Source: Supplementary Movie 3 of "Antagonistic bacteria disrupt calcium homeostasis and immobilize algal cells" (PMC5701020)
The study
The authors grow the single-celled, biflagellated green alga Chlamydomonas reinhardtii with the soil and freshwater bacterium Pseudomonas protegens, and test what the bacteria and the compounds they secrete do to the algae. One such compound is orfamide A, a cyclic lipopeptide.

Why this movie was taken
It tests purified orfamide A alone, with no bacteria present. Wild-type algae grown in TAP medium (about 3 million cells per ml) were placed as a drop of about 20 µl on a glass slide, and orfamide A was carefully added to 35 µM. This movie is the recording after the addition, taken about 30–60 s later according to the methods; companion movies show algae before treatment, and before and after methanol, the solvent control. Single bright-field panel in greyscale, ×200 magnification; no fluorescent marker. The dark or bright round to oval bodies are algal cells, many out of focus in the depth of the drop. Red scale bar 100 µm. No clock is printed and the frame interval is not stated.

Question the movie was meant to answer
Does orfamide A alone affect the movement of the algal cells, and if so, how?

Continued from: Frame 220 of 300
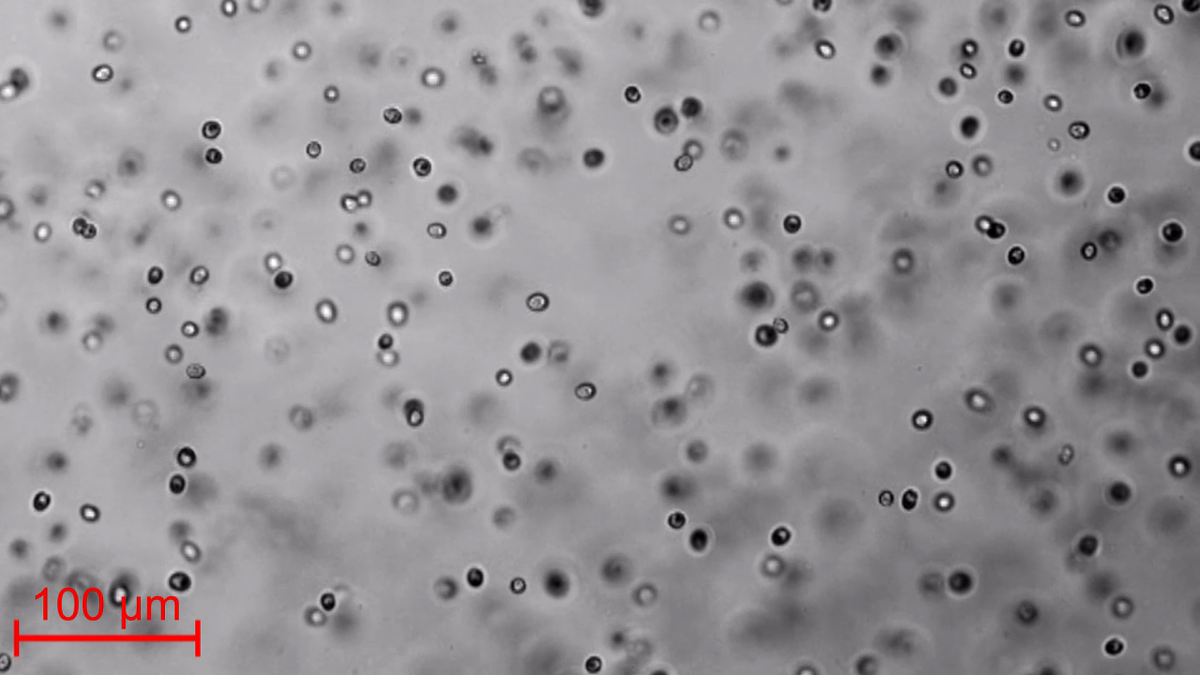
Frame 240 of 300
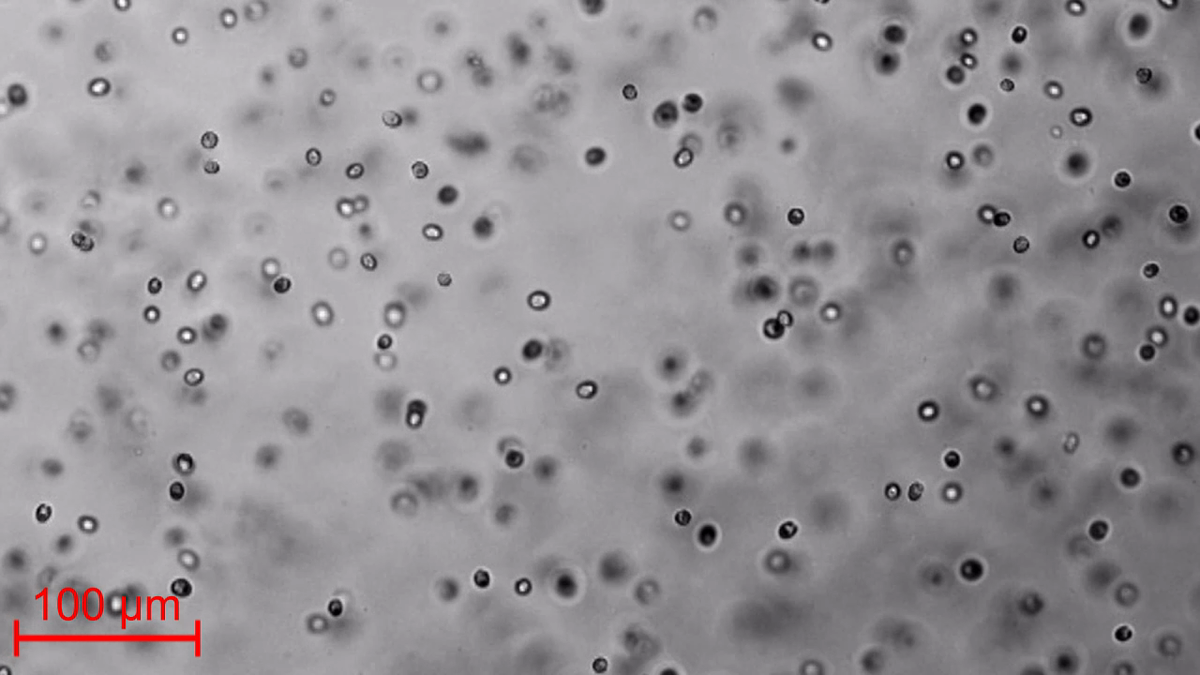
The algae are still carried rather than swimming, and their shared motion now looks mostly like a slow swirl. Cells along one side descend, those along the lower margin move toward the other side, and cells there climb. Central cells scarcely move, and cells near the top shift only slightly. No cell moves more than about 10 µm or darts or turns on its own. The outward stretch seen earlier has become weak, leaving rotation as the clearer component.

Depth adds a smaller difference. In several places, dark-looking cells shift a few micrometres in one common direction relative to bright-centred neighbours, opening one overlapping pair, as sliding fluid layers would do to inert cells. A tightly apposed pair instead sharpens and travels as a unit, consistent with attached sisters.

Many dark cells gain detail without bursting, continuing the focal shift. Orfamide A's motility block persists without visible recovery; flagellar paralysis and shedding remain indistinguishable.

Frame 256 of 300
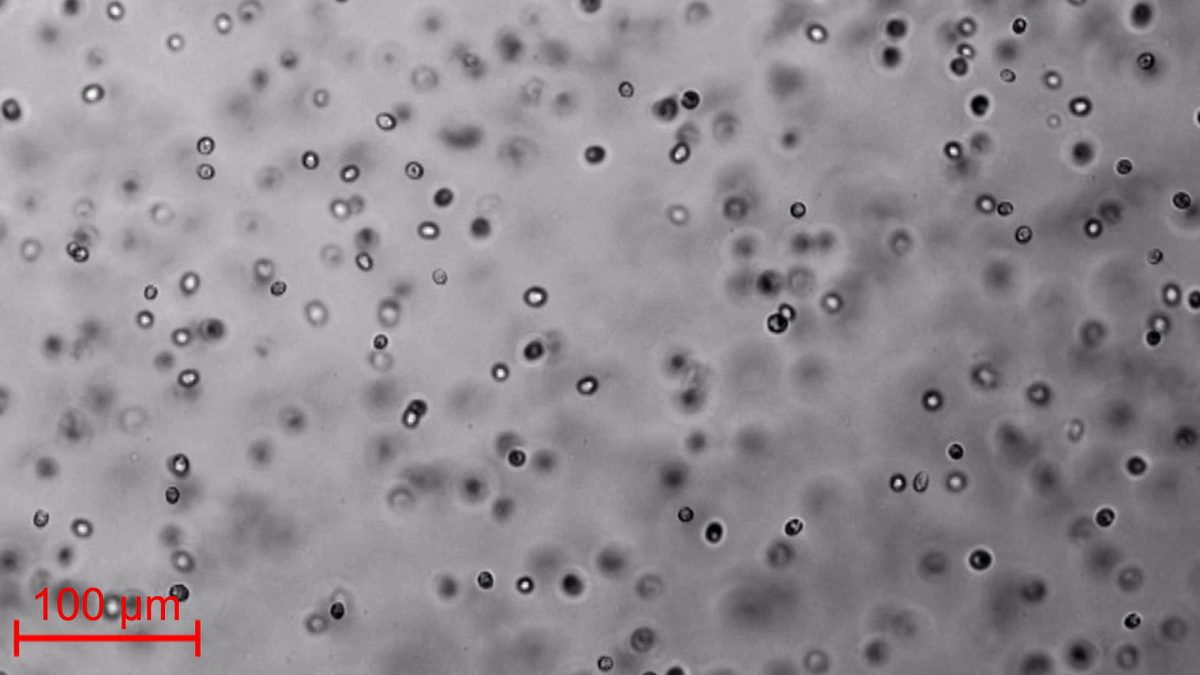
The algae still generate no visible thrust and stay caught in the slow swirl. Cells on one side climb by about 6–8 µm, many near the top shift about 3–4 µm back toward the other side, and cells there drift outward by about 3 µm, most of them also sinking slightly down the field. Cells along the lower margin cross only weakly, and central cells scarcely move. No cell travels more than about 10 µm or darts, turns back or leaves its neighbours' path, so fluid circulation remains a better explanation than weak individual swimming.

On the climbing side, an oval cell comes to look slimmer and more tilted while keeping its spacing from a rounder neighbour. Shear could roll an inert, non-spherical cell this way, although changing focus may contribute. Two overlapping pairs open slightly as their dark and bright-centred members part, again consistent with layers moving differently.

Dark cells keep gaining detail without visible bursting. Orfamide A's block persists without recovery; stalled and shed flagella remain indistinguishable.

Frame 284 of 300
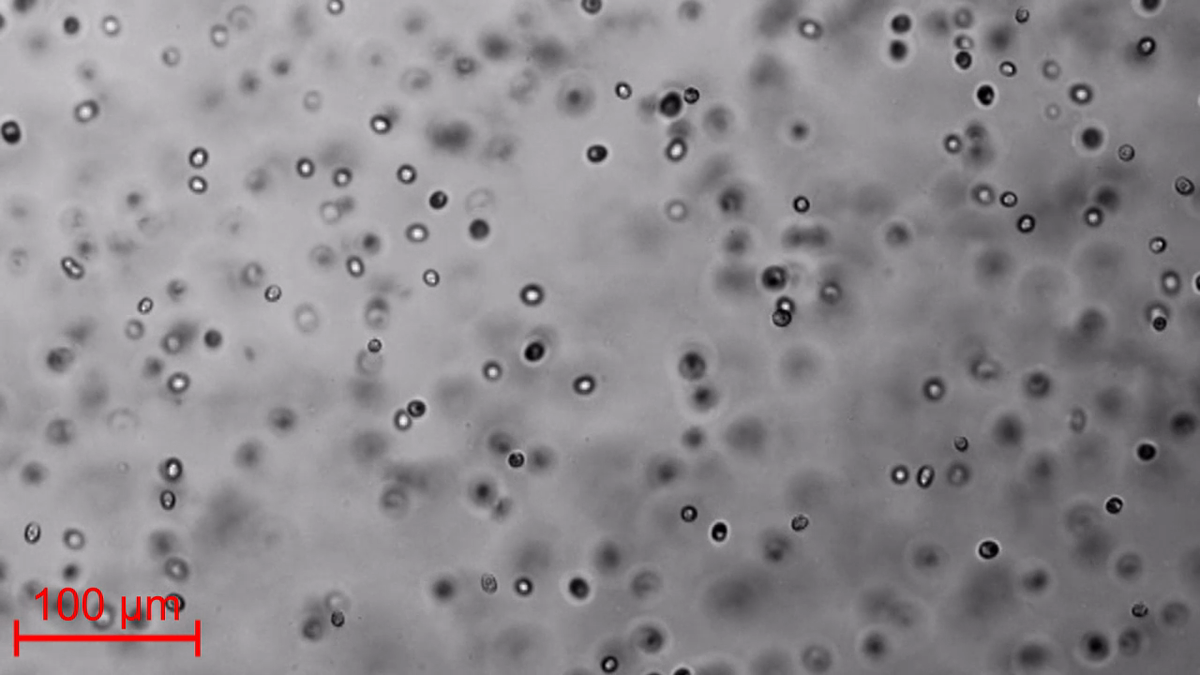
The algae still show no self-propulsion. The slow circulation continues to carry them, fastest at the edges: cells on the descending side shift up to about 12 µm and those on the climbing side about 8–9 µm, while central cells scarcely move. Two neighbours on the descending side travel about 8 µm with their spacing almost unchanged, as passengers in fluid would.

Depth again separates cells. One overlapping pair opens as its bright-centred member slides about 5 µm away from a nearly stationary dark one. Near the centre, two blurred cells move together by about 7–8 µm against nearby cells creeping the opposite way, and one comes to overlap a paler body. Their shared, gradual path fits another fluid layer better than swimming. A tightly apposed doublet drifts as a unit while sharpening, consistent with attached sisters.

More dark cells gain detail without visible bursting. Nothing indicates recovery from orfamide A, though whether the flagella are stalled or shed remains unresolved.

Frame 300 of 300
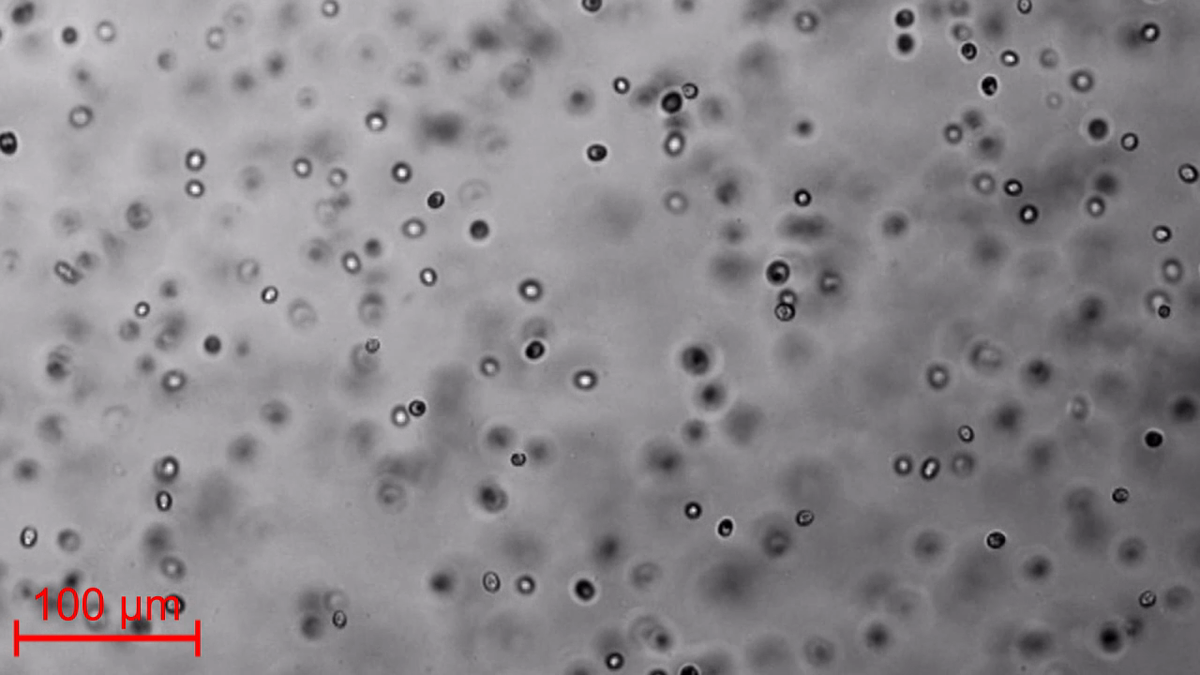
The algae end the recording as they began it, carried by fluid with no visible thrust or recovery. Cells on one side climb about 6–8 µm, while those on the opposite side mostly drift outward by about 3 µm, with no shared descent, and central cells creep about 2–3 µm the same way as the climbing side. Because cells at several depths are carried along, most are suspended rather than held to the glass, so sticking by their flagella is a poor explanation for the lost swimming.

One overlapping pair opens by 2–3 µm as its bright-centred member outpaces its neighbour. That neighbour and a nearby dark cell gain internal detail, consistent with the ongoing focal shift; bodies stay whole, without visible bursting.

The companion movies supply the contrast. Before orfamide A, most cells jump several micrometres between successive frames in directions unrelated to their neighbours', and after methanol they also keep changing place from frame to frame. Here cells shift about 0.3 µm per frame on average, mostly alongside their neighbours. The frame intervals are not stated, but the loss of independent headings does not depend on them. Orfamide A alone, without bacteria, is therefore enough to immobilise the algae. It probably acts through calcium disturbance that sheds the flagella: in other work it raises cytosolic calcium and deflagellates Chlamydomonas (PMC11009677). Counting flagella on the cells filmed here would test that.

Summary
Chlamydomonas normally swims by beating two anterior flagella, driven by dynein and ATP and tuned by calcium, at roughly 100 µm per second in other work. Here, algae exposed to orfamide A for about 30–60 s show no visible propulsion. The movie prints no clock, so times are frame numbers. From frames 1 to 17, focused cells typically shift by about 7 µm, and neighbours move together. Through frame 143 they drift smoothly in a slow flow that turns and stretches, with one side descending and the other climbing, and with headings that also depend on depth. Refocusing in two steps between about frames 137 and 149 brings other cells into view, and these do not dart or turn either. The turning nearly stops through frame 188, then returns, and by frames 220–284 it dominates as a slow swirl. Fluid therefore carries passive bodies. Slow focal changes probably reflect settling or focus drift. Most bodies stay whole, none visibly bursts, and none recovers. Orfamide A probably disables flagella through calcium disturbance, which this movie cannot show.

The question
Yes, orfamide A alone immobilises the algae: they lose active swimming and only drift. Frames 1–17 show the immobility already established, frames 137–164 show it in cells newly brought into focus, and frames 220–284 show cells carried by a shared swirl without recovery. The companion movies support the cause: before treatment, cells move in directions unrelated to their neighbours', and after methanol they still change place from frame to frame, so neither the handling nor the solvent explains the stop. No bacteria were present, so none are needed. The onset was not recorded, no speed can be measured without the frame interval, and the flagella are unresolved, so this movie cannot separate paralysis from shedding. Other work favours shedding: orfamide A acts within about a minute, raises cytosolic calcium and deflagellates Chlamydomonas (PMC11009677).

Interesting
First, no followed cell escapes the block, despite probable differences in age and cell-cycle stage. The dose may saturate a target common to all cells. I am fairly confident of the uniformity, less so of its cause. Tracking single cells across a dose series, filmed from the moment of addition, would show whether cells stop together or at different thresholds.

Second, cell bodies outlast motility: outlines remain whole through frame 300. This suggests selective disruption rather than rapid lysis, though membranes could leak. Confidence is moderate. Dye exclusion, a calcium reporter, flagellar counts, and washout with regrowth, which takes about 1.5 h after shedding (PMC11169674), would separate calcium-triggered shedding, paralysis and death.

Third, some tightly apposed doublets travel as units, one of them through most of the movie while its axis tilts, whereas other apparent pairs slide apart as overlapping cells at different depths. The persistent pairs could be unseparated sisters or newly adhering cells. Confidence is low to moderate. Counting doublets before and after treatment, with mother-wall staining and synchronised cultures, would distinguish these.

